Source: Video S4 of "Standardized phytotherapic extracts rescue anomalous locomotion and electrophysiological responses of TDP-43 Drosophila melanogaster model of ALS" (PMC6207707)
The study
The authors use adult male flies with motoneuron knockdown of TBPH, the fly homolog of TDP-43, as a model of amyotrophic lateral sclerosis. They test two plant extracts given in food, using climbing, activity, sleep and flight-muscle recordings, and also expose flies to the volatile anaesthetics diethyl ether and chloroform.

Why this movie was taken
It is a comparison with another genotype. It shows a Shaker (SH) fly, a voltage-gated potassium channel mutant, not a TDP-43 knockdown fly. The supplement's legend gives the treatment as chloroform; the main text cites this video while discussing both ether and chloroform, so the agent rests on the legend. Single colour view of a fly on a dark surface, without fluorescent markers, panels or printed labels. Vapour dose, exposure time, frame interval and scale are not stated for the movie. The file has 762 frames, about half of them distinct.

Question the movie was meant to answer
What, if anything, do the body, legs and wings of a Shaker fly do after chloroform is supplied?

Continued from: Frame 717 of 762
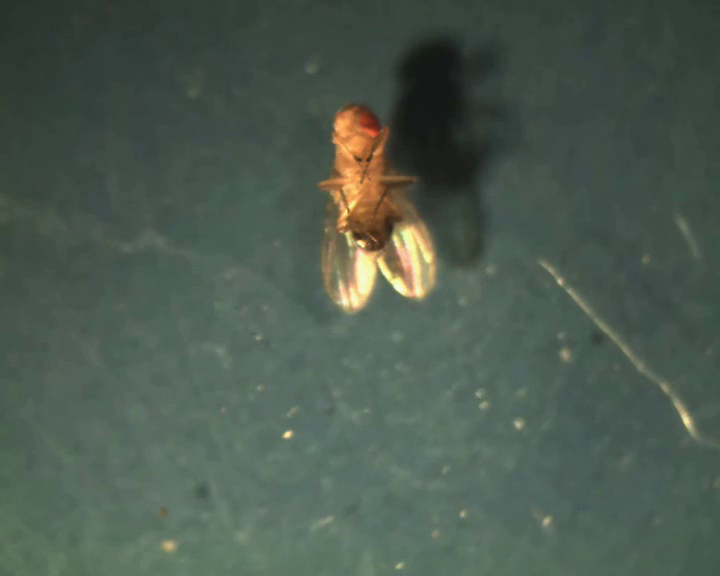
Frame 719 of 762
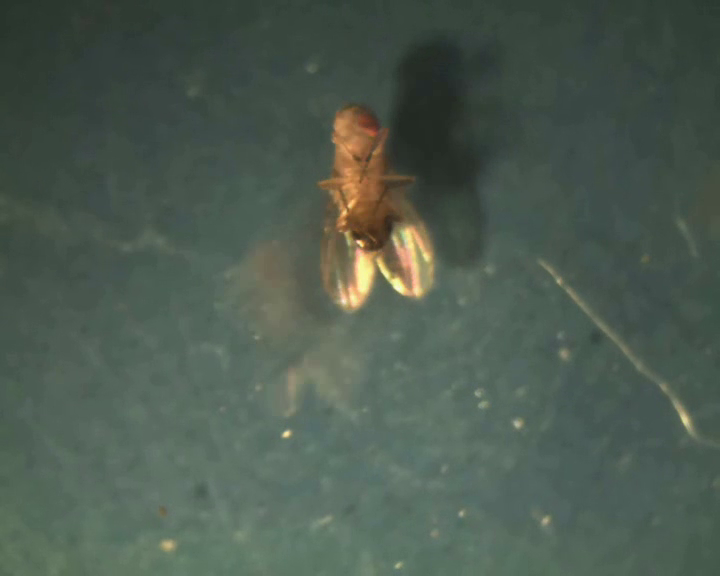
The Shaker fly itself does nothing new in the sharp part of this picture: the crossed forelegs, the legs at the thorax-abdomen junction, the hind-leg segment, the head and the wing V all keep their places, so there is no sign that its motoneurons have resumed firing.

A faint second shape appears beside and behind the wings, reddish at the head end and pale and forked at the other, in the same head-to-tail direction as the fly. The fly, its shadow and the surface fibre all lose a little contrast together. The picture therefore most likely mixes two successive moments, and the faint shape is probably this same fly already shifted by about half its length, not a second animal and not a wing stroke.

The faint shape still has a folded, V-winged outline, with no leg extension resolved. So fast a displacement of a limp fly is more likely imposed from outside than made by its own legs, but the image is too faint to exclude an active jump. The lull ends here without visible recovery or renewed shaking.

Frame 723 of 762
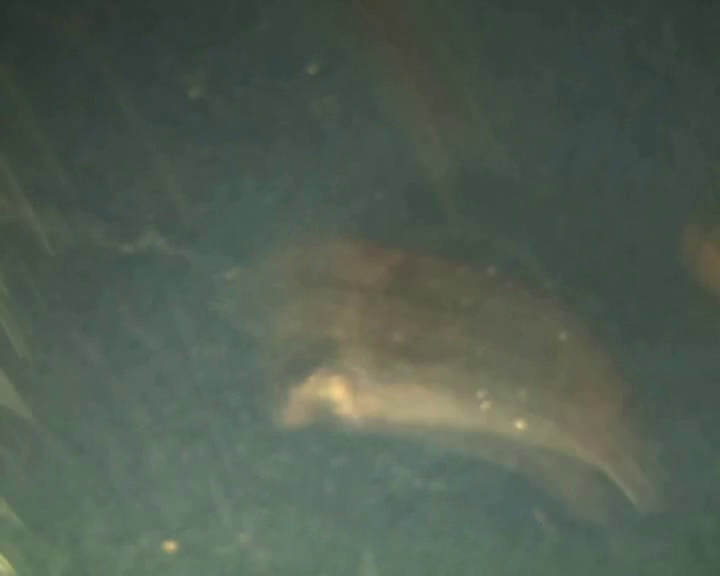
The Shaker fly gives no readable motor response as it leaves its place. It lies supine with legs folded and wings in the same V up to frame 721, with the faint displaced shape still beside it. By frame 723 body, shadow and the long surface fibre are gone from their places, with no leg extension, wing stroke or righting seen beforehand. The fibre going too points to something sweeping the surface, which a jump or wingbeat would not readily explain.

The large curved smear, with a brownish band beside a bright one, is most likely the fly itself streaked by fast motion, body and pale wings drawn out along an arc, although a moving tool could contribute. Pale streaks like bristles enter at the edge of the view, while several specks and a fine strand keep their places.

Smeared like this, the fly cannot report muscle activity. Whether motoneuron drive can return after chloroform, or whether the fly would respond to being handled, remains untested.

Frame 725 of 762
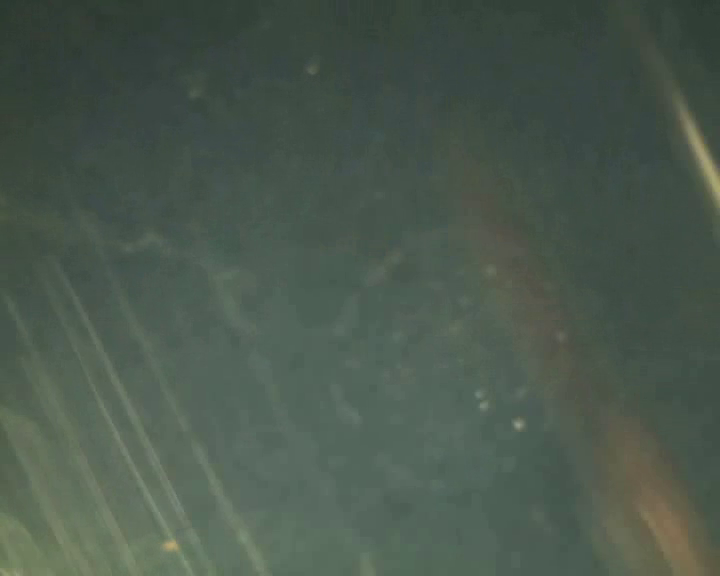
The Shaker fly is no longer recognisable in view, so these frames carry no reading of its motor system. It was probably removed by handling rather than by its own muscles. The curved smear has left the area where the fly lay, while fine parallel streaks like brush bristles now lie beside it and a blurred reddish band, perhaps the fly still in motion or part of the tool, crosses the other side. Several specks and the fine strand keep their places on the bare surface, so this is the same preparation with a brush probably passing over it.

Touch would excite mechanosensory bristles and test whether reflex arcs could still fire Shaker motoneurons. However, no contact or leg response was resolved before the fly vanished, so depth and reversibility of the suppression remain unknown. An escape is not strictly excluded, but nothing visible supports one.

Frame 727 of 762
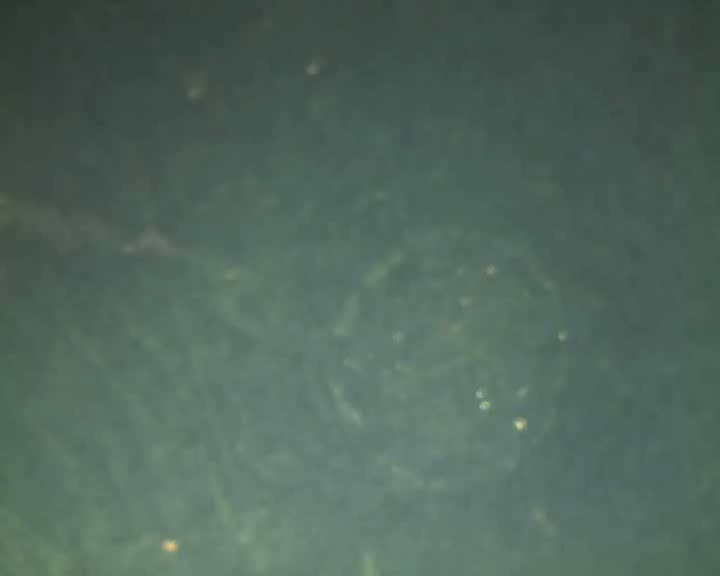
The Shaker fly is still absent, so its nerves and muscles give no reading here. The bristle-like streaks and the reddish band have largely cleared, leaving a bare surface on which some specks keep their places while the long fibre and many other specks are gone, as sweeping would leave it. No fly, leg or wing lies among them. This supports the view that the fly was swept or lifted off by a passing tool, probably a brush.

An escape would have needed the leg extensors and flight muscles to come back abruptly from a lull of about 500 frames that was broken only by tiny leg slips, and no such contraction was seen. Passive removal is therefore the more likely explanation. The record still contains no resolved response to touch and no recovery, so whether chloroform left the motor axons able to fire, and whether its effect was reversible, remains unknown.

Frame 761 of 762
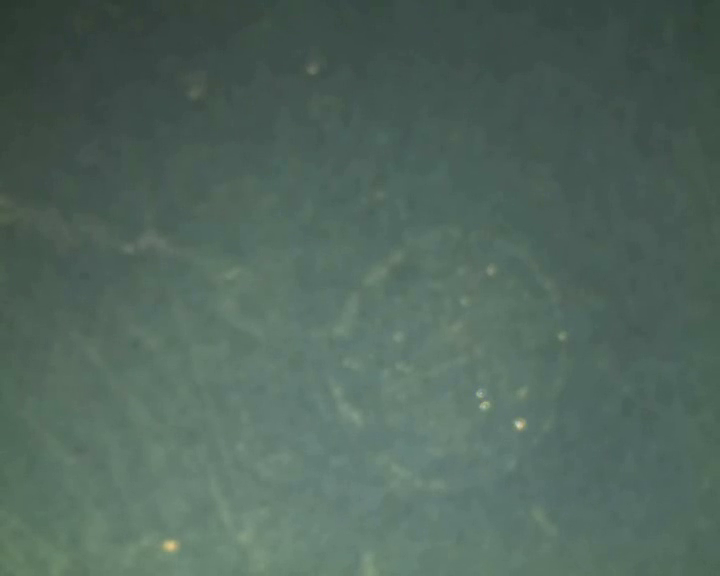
The Shaker fly does not return, and the bare surface stays unchanged to the end, so the record closes without any recovery, righting or resolved response to touch. The absence of any fly walking or flying back into view adds nothing about its excitability, since it was probably removed passively.

What the movie supports is therefore limited to the earlier phase. A supine fly moved its legs in separate bouts and turned its head, with small adjustments ending by about frame 185 to 203, while its wings held their V. Its legs then fell quiet, apart from slow creep and a few tiny slips that did not spring back. Motoneurons and leg neuromuscular junctions were probably still working at first, and chloroform may then have suppressed central drive, conduction or transmission.

Whether losing the Shaker current prolonged or enlarged those leg movements cannot be judged here without a wild-type fly under the same vapour. Fine tremor and reversibility also remain unsettled.

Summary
Motoneurons in the thoracic ganglion drive the leg, steering and flight muscles. From other work, the Shaker channel helps repolarise motor terminals (PMC5818553), so its loss prolongs transmitter release, but probably amplifies spikes more than it starts them. The file gives no reliable time scale, so times are frame numbers.

The fly lay on its back, nearly still until about frame 29 apart from one leg tip drawing in by frame 23. It then moved its legs in separate bouts (about frames 31 to 55, 87 to 125 and 151 to 183), resting between them, and slowly turned its head, while wings and trunk held. Leg motoneurons and neuromuscular junctions were therefore probably working. The legs then settled into a flexed, crossed posture and stayed nearly still to about frame 721, except for slow creep and tiny slips near frames 390, 567 and 700. Chloroform probably suppressed central drive, axonal conduction or transmission. The fly was gone by frame 723, probably swept off by a brush, and did not return.

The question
The movie answers this partly. The legs of this supine Shaker fly repositioned repeatedly at first, then fell almost silent. The wings showed no beat or clear change of angle, and the body made no righting attempt. Within bouts the legs stepped to new positions and stayed, so sustained shaking is not seen at any stage; only very fine tremor escapes the image. By the same measure of change between views, the TDP-43 knockdown fly given chloroform in a companion movie moved almost throughout, while this fly was still in about nine of ten steps. GAL4 control flies under ether also moved their legs now and then, so the early movements need not be a Shaker effect. The start of chloroform exposure is not shown. Without an unexposed Shaker fly or a wild-type fly under chloroform, neither chloroform nor genotype can be assigned as the cause.

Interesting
First, the legs moved while the wings stayed fixed. Leg circuits may resist chloroform longer than wing circuits, or the wings may simply have been pinned beneath the supine body. Volatile anaesthetics can also excite neurons briefly at low concentration, as halothane does in snails (PMC6555191), so the early bouts might be such a phase. Recording from leg and flight muscles in tethered Shaker and wild-type flies under measured vapour would separate these.

Second, the head turned in one direction: one eye was gradually lost from view as the other became more exposed, most clearly around frames 31 to 35 and 111 to 117. The reciprocal change makes a head turn likelier than a foreleg covering an eye. Neck muscles probably started it, but the later slow drift may be passive. Close side-view video with neck-muscle recording would test it.

Third, during the lull more than one leg slipped without springing back. The largest slip, in a hind leg, began abruptly between frames 565 and 567, then slowed into a creep. Falling flexor tone seems likelier than weak motoneuron bursts, with moderate confidence. Leg electromyography, with dead flies as a control for passive slippage, could decide, and washout with a touch stimulus would show reversibility.

